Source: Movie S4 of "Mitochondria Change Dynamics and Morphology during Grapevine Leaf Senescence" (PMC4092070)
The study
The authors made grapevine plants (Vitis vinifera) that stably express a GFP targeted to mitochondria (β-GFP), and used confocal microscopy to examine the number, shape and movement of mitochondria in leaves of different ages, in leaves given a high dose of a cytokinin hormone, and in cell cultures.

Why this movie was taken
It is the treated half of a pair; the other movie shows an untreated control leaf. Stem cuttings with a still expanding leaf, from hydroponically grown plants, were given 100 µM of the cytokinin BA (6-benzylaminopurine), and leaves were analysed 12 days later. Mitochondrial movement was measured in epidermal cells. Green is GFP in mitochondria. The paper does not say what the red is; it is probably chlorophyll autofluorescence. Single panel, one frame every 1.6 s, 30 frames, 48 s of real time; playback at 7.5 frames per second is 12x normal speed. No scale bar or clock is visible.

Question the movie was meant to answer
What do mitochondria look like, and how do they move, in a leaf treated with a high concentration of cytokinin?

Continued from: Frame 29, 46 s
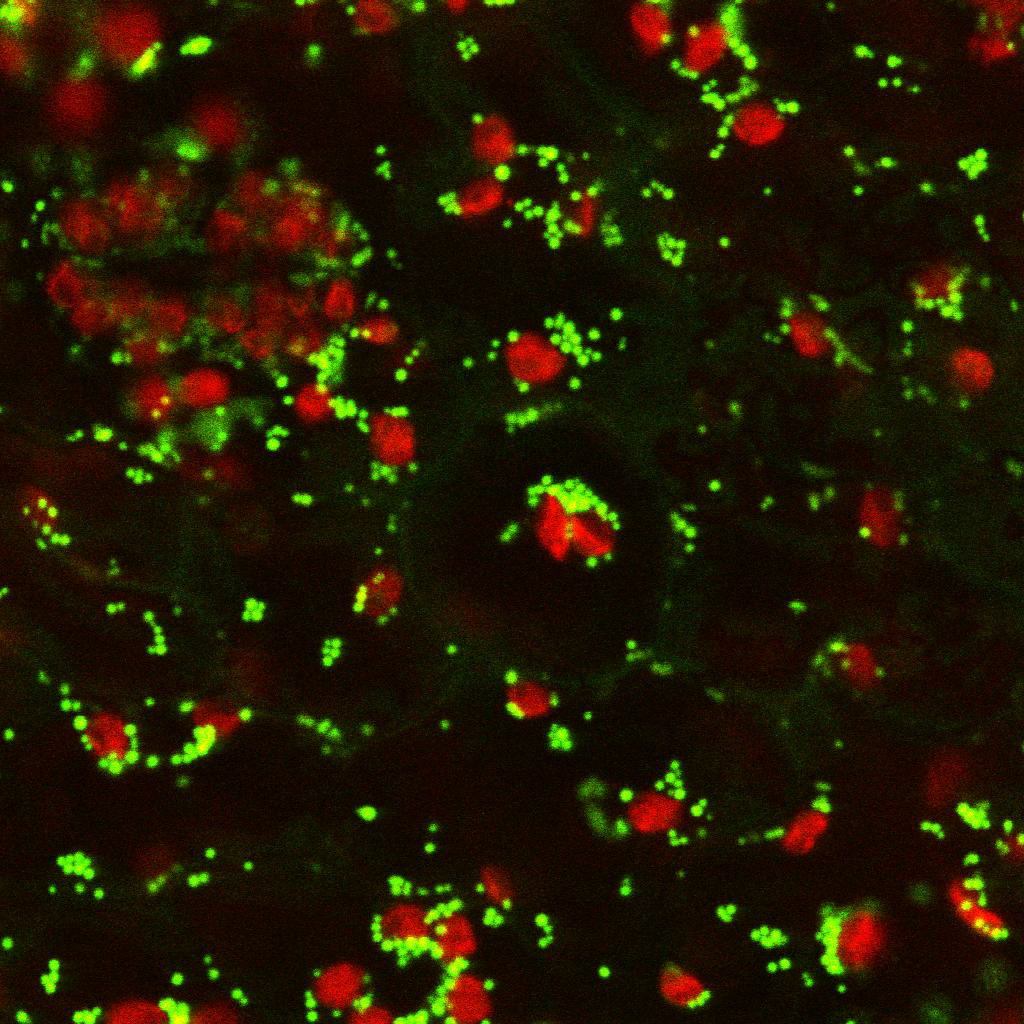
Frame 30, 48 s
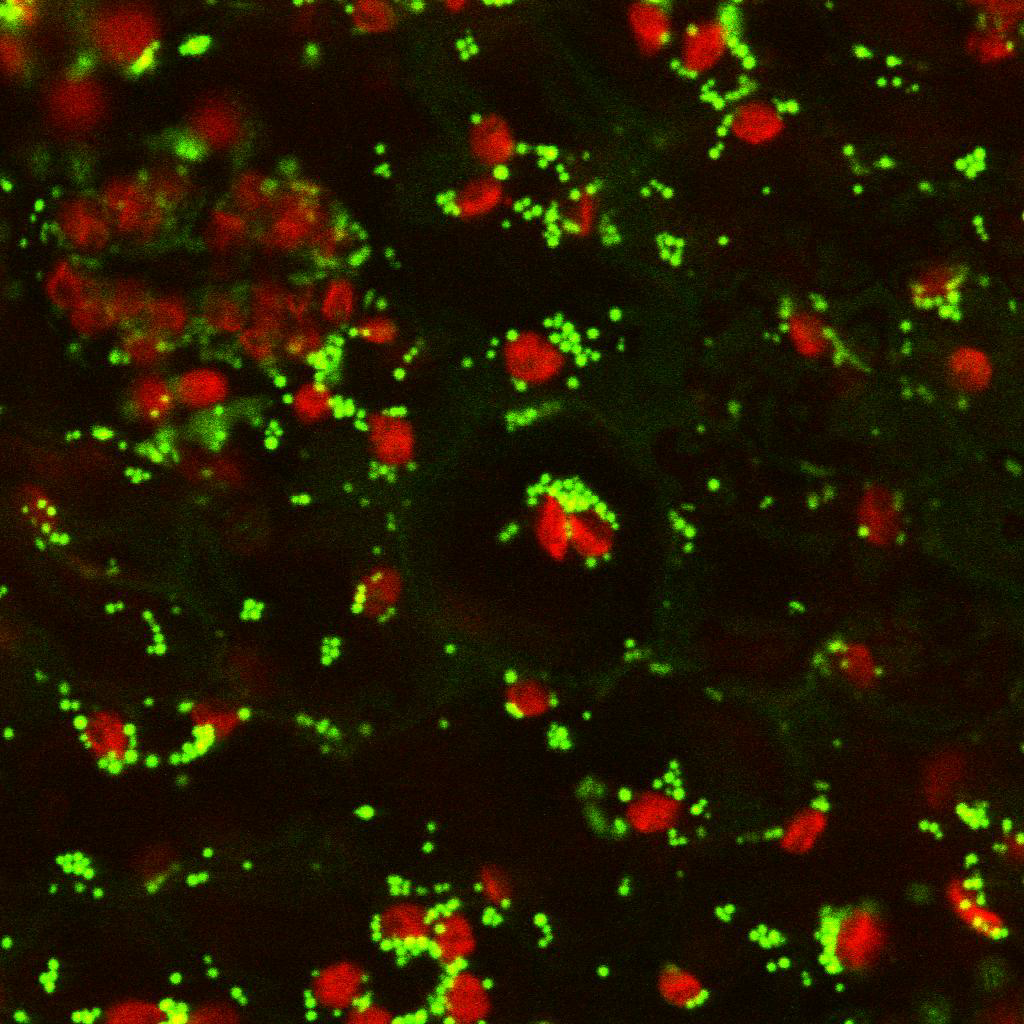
Most mitochondria stay arrested in the final interval. The cap on the plastid pair, the four-bead clusters and the short rows keep their members and order, apart from a slight drift shared by the whole tissue. The pair beside the capped plastids nearly holds the tilt it had at 46 s. Outside the probable guard cells, the tumbling two-bead body turns again beside its large round neighbour and a smaller dim one, so all four bodies now show at once. This fits loosely held organelles jostling thermally, not motor-driven travel.

Over 48 s, then, the mitochondria lack visible long-range transport and streaming, while β-GFP remains in discrete, mostly rounded bodies. Among those that could be followed throughout, about two thirds, the typical net shift is only about 0.15 of a body width; about one in ten moves more than half a width, and one reaches about two. Failure of actin-myosin transport, through damaged actin or low ATP, combined with uneven local confinement is still the best guess. Neither cause was measured, nor was respiration or cell viability. The untreated partner leaf (Movie S3) shows elongated, moving mitochondria, which links the state to BA, but mitochondria in the stomatal cells of an untreated senescent leaf (Movie S2) also scarcely move, so stillness is not peculiar to BA.

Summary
In plant cells generally, mitochondria ride myosin XI motors along actin, while fusion and division set their shape and number. In this BA-treated grapevine leaf, β-GFP marks mostly separate, rounded mitochondria. Many sit in tight clumps and short rows or against probable chloroplasts, and this pattern is present from 0 s. Long-range transport is already absent over the first 7 s. Through 13, 26 and 40 s four-bead clusters, a curved row and the cap on a plastid pair keep nearly the same members and order, shifting only with the drifting tissue. No streaming, clear fusion or division is visible. A jolt near 41 s doesn't scatter the groups. Over 48 s the typical net shift is about 0.15 of a body width, but a minority moves locally throughout: a two-bead body beside the probable guard cells tumbles from the start, a pair near the capped plastids turns progressively and flips its tilt at 46 s, one five-bead clump opens into a chain, and one lone mitochondrion creeps about two body widths. Failed actin-myosin transport plus uneven local confinement is the likeliest explanation, since in Arabidopsis wiggling survives without actin but directed travel does not (PMC7935954). Actin, ATP, respiration and viability were not measured.

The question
The mitochondria are mostly small round bodies, often clustered, beaded in rows or pressed against plastids, and they show almost no long-range movement, only local wiggling and slow rearrangement. The movie answers this descriptive question clearly for this field: the 0 s frame shows the shape and grouping, and the arrangements at 13, 26, 40 and 48 s show the arrest. The untreated partner leaf (Movie S3) has many rods and short branched tubules, and its mitochondria sweep over new ground far more (about 1.5 times their own area in 48 s, against about 0.15 here), so rounding, clustering and arrest go with BA in this pair. One field of each cannot establish cause or say when the changes arose, and stomatal cells of an untreated senescent leaf (Movie S2) also show little movement; replicates and matched cell types are needed. Lasting β-GFP shows that discrete organelles persist, not that they respire. A 48 s recording also cannot exclude rare or very slow transport, fusion or division.

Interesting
1. Mitochondria form compact clusters of a few beads. Several four-bead groups stay fixed, while one five-bead clump opens into a bent chain between about 11 and 36 s, and none visibly merges. They could be division products left together once transport failed, or mitochondria that stuck after meeting. The clusters are clear; their origin is uncertain. Imaging earlier days after BA, with photoconvertible matrix protein or a blocked division dynamin (DRP3), would separate these.

2. Mitochondria cap a closely paired set of plastids, mostly on one side. This could mean tethering, trapping in shared cytoplasm, or metabolic exchange; the pair may be a dividing plastid. The association is clear, its function is a guess. Electron microscopy for contact sites, with untreated leaves compared, would test it.

3. About one followed mitochondrion in ten shifts by more than half a body width in 48 s while most hold still, so confinement is uneven. The turning pair and tumbling two-bead body are clear; whether the slowest creep is thermal or weakly motor-driven is not. Fast 3D tracking with actin and ER markers, actin disruption and ATP depletion would show what holds them.

